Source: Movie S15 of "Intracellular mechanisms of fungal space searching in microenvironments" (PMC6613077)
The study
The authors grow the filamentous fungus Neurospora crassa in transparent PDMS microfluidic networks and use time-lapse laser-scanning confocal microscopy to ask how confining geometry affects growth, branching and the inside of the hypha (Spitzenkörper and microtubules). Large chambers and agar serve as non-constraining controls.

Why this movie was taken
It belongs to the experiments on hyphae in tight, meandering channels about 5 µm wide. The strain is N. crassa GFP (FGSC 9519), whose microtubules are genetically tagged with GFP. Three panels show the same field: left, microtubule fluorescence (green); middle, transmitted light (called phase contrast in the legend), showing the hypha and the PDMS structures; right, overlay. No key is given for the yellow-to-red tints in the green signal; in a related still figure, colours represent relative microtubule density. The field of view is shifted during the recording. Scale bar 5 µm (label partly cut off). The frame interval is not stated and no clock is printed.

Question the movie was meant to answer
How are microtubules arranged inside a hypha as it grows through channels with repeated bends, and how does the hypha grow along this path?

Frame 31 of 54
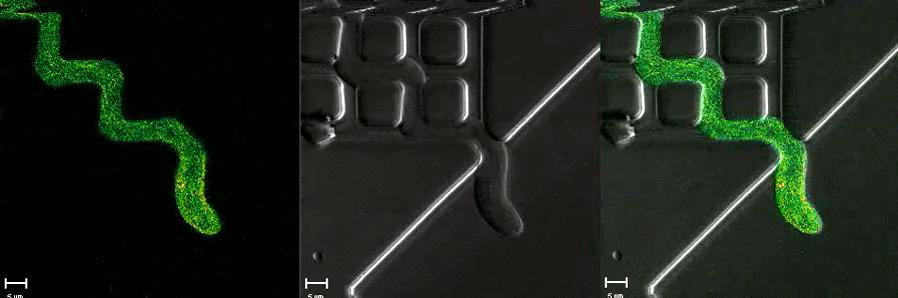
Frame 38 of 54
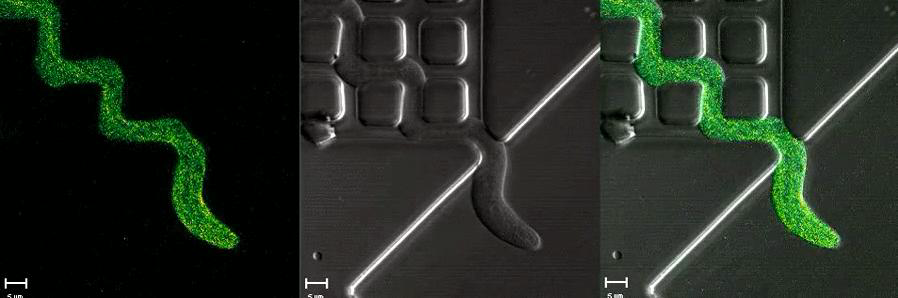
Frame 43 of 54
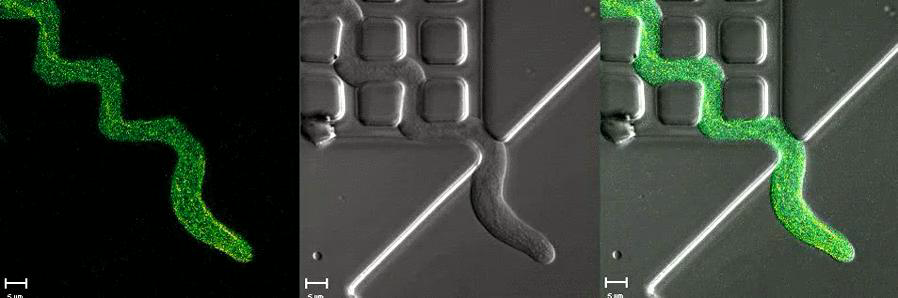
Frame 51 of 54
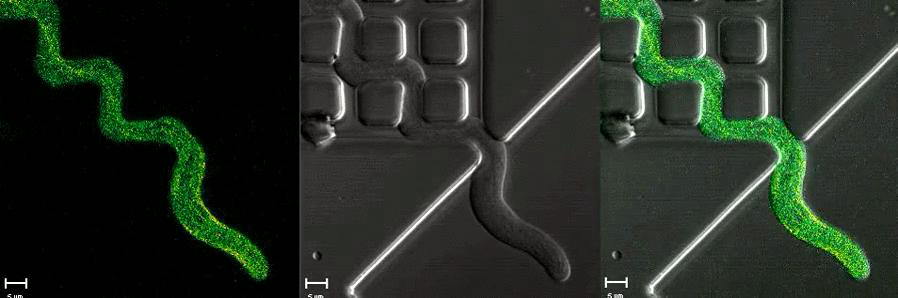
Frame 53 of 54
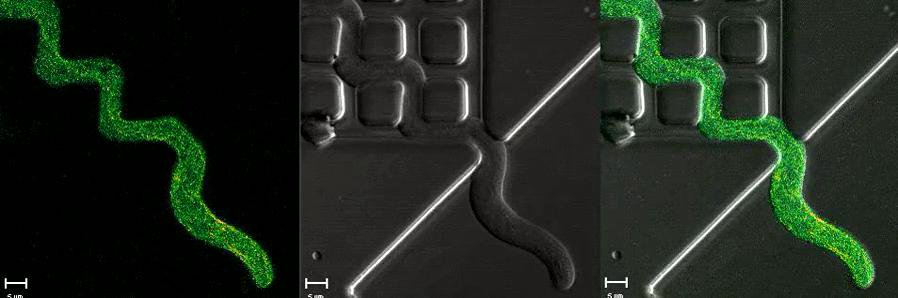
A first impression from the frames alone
Microtubule density builds on the future inner flank about when, or just before, the apex turns in open space. Frames: in 39-48 dense signal appears along the lower-wall-side flank behind the apex while the tip still runs nearly straight. In 48-53 the tip curves toward that flank. Before and during the first free turn (26-29) strong signal also lies on the flank that becomes concave. Established: in N. crassa microtubules help keep the Spitzenkörper and growth axis stable, and microtubule loss makes hyphae meander. Inference: a one-sided bundle could bias the vesicle supply centre, so flank density might predict turns. It could instead follow an off-centre Spitzenkörper too small a shift to see. There are only two turns, the signal is grainy, and the opposite flank is also bright in 47-50, so this is a lead and not a result.

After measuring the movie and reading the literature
Fungal filament's denser side matches its coming turn
In both of the two free turns of one fungal filament leaving a maze, tubulin signal near the wall just behind the tip was slightly denser on the side it curved towards, but whether that bias comes first or helps to turn the tip cannot be told from this movie.

First, what could not be tested or went against the claim. Steering by flank microtubules needs many unconfined turns, a labelled Spitzenkoerper and a local perturbation; this movie has one hypha, two free turns and none of the rest. Neither of two other testable movies repeats a clear lead.

A hypha leaves a staircase of narrow channels and makes two gentle turns in open space. The first reader saw microtubule signal gather on the flank that would become the inside of the second. Near the wall, 3-7 um behind the apex, the bias is there: towards the upper flank at 9 of 9 time points in frames 19-32 and the lower at 13 of 13 in 33-51 (means -0.076 and +0.053). Its sign fits 2 of 2 turns. It is small and depends on depth: slightly deeper, frames 39-43 favour the opposite flank in 4 of 4 points, and over most of the half-width the bias appears only with the turn, at 45-51.

The near-edge switch comes at frame 33; heading is at its minimum at 38 and turns back from 38-41. So the bias is clearly ahead in 1 of 2 turns. The lag correlation peaks with the flank first (0.87, p=0.026), but the hypha made a single swing of heading, and anything following heading then also leads turn rate. The bias follows heading equally well (0.86), and heading alone predicts the later turn (-0.82). A partial correlation of 0.56 remains.

In S14 the bias precedes 3 of 3 right turns but not clearly 2 of 2 left turns, and r is 0.47 at +1 against 0.44 at -1. On agar (S3) the flanks swing by up to 0.19 with little net turning and with opposite sign to both the steering and the memory reading; tracking there is noisy.

The source paper already describes microtubules on the inside of bends and along the remembered direction, and Fig. S32 appears to average this hypha. A review links failed microtubule convergence with meandering. Several SI images, including Fig. S15, were not opened.

Seen: a small near-edge bias matching two turns in one hypha. Inferred, about 55%: the known corner-cutting pattern persisting outside the channels, although S14 shows the bias trailing heading. Untested: whether the array drives, follows or shares a cause with the turn. Imaging tubulin and Spitzenkoerper together through many free turns would decide.

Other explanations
1) Flank microtubules steer the tip (about 8%). For: lag peak with flank first, partial r 0.56. Against: 2 turns in 1 hypha; a lead in 1 of 2 turns and near the edge only; deeper band opposite in 39-43; no clear lead in S14; opposite sign in S3. The tests it needs, many unconfined turns, a Spitzenkoerper label and local ablation, cannot be run on these movies.
2) Passive follower of an off-centre Spitzenkoerper or of tube shape (about 25%, overlapping the best explanation). For: Fig. 3A shows microtubules tracking an off-axis Spitzenkoerper; in S14 A trails heading. Against pure local curvature: r=0.34.
3) Chance or imaging (about 12%). For: the switch (32 to 33) comes just after the field was moved at 31, so a focal change is possible; results depend on the edge band; S3 shows asymmetry this large without matching turns; apex points from before the move lie off the later tube midline, so turn 1 headings are less secure. Against: frame 32, after the move, is still negative; 13 of 13 later points agree in sign; transmitted-light brightness varied 40-78 without the green panel following.

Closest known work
Nearest: PMC6613077 (opened): same experiment, inner-flank microtubules at wall-imposed bends and directional memory. Left as new: only the description of flank bias over time through two free turns of one hypha, not a shown lead or cause. PMC2728830 (opened at passages): review; A. nidulans and N. haematococca mutants whose microtubules do not converge at the apex or whose Spitzenkoerper is off centre, with zig-zag or meandering growth in kinesin and Tea mutants; no flank-density time course in the passages read. PMC12109565 (opened at passages): same subject, restates Spitzenkoerper plus microtubules as the hardware of directional memory. PMC3741187 and PMC12704382 were listed but not opened. Seven searches showed no such lead in titles or openings of abstracts.

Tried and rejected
First centreline gave unreliable headings at the cap; redone by apex tracking. Display scaling: yellow follows green intensity, and only 2 pixels outside the scale bar saturate in frame 39. Duplicates removed. Field shift checked by image correlation: 60,41 against 59.8,41.4 used. Circular-shift null left 1-3 of 20 as high, so it does not settle the lag. Local tube curvature rejected as main driver (r=0.34). Changed in this revision: the S3 result and the deeper-band result are counted against both readings, and probabilities are lowered.

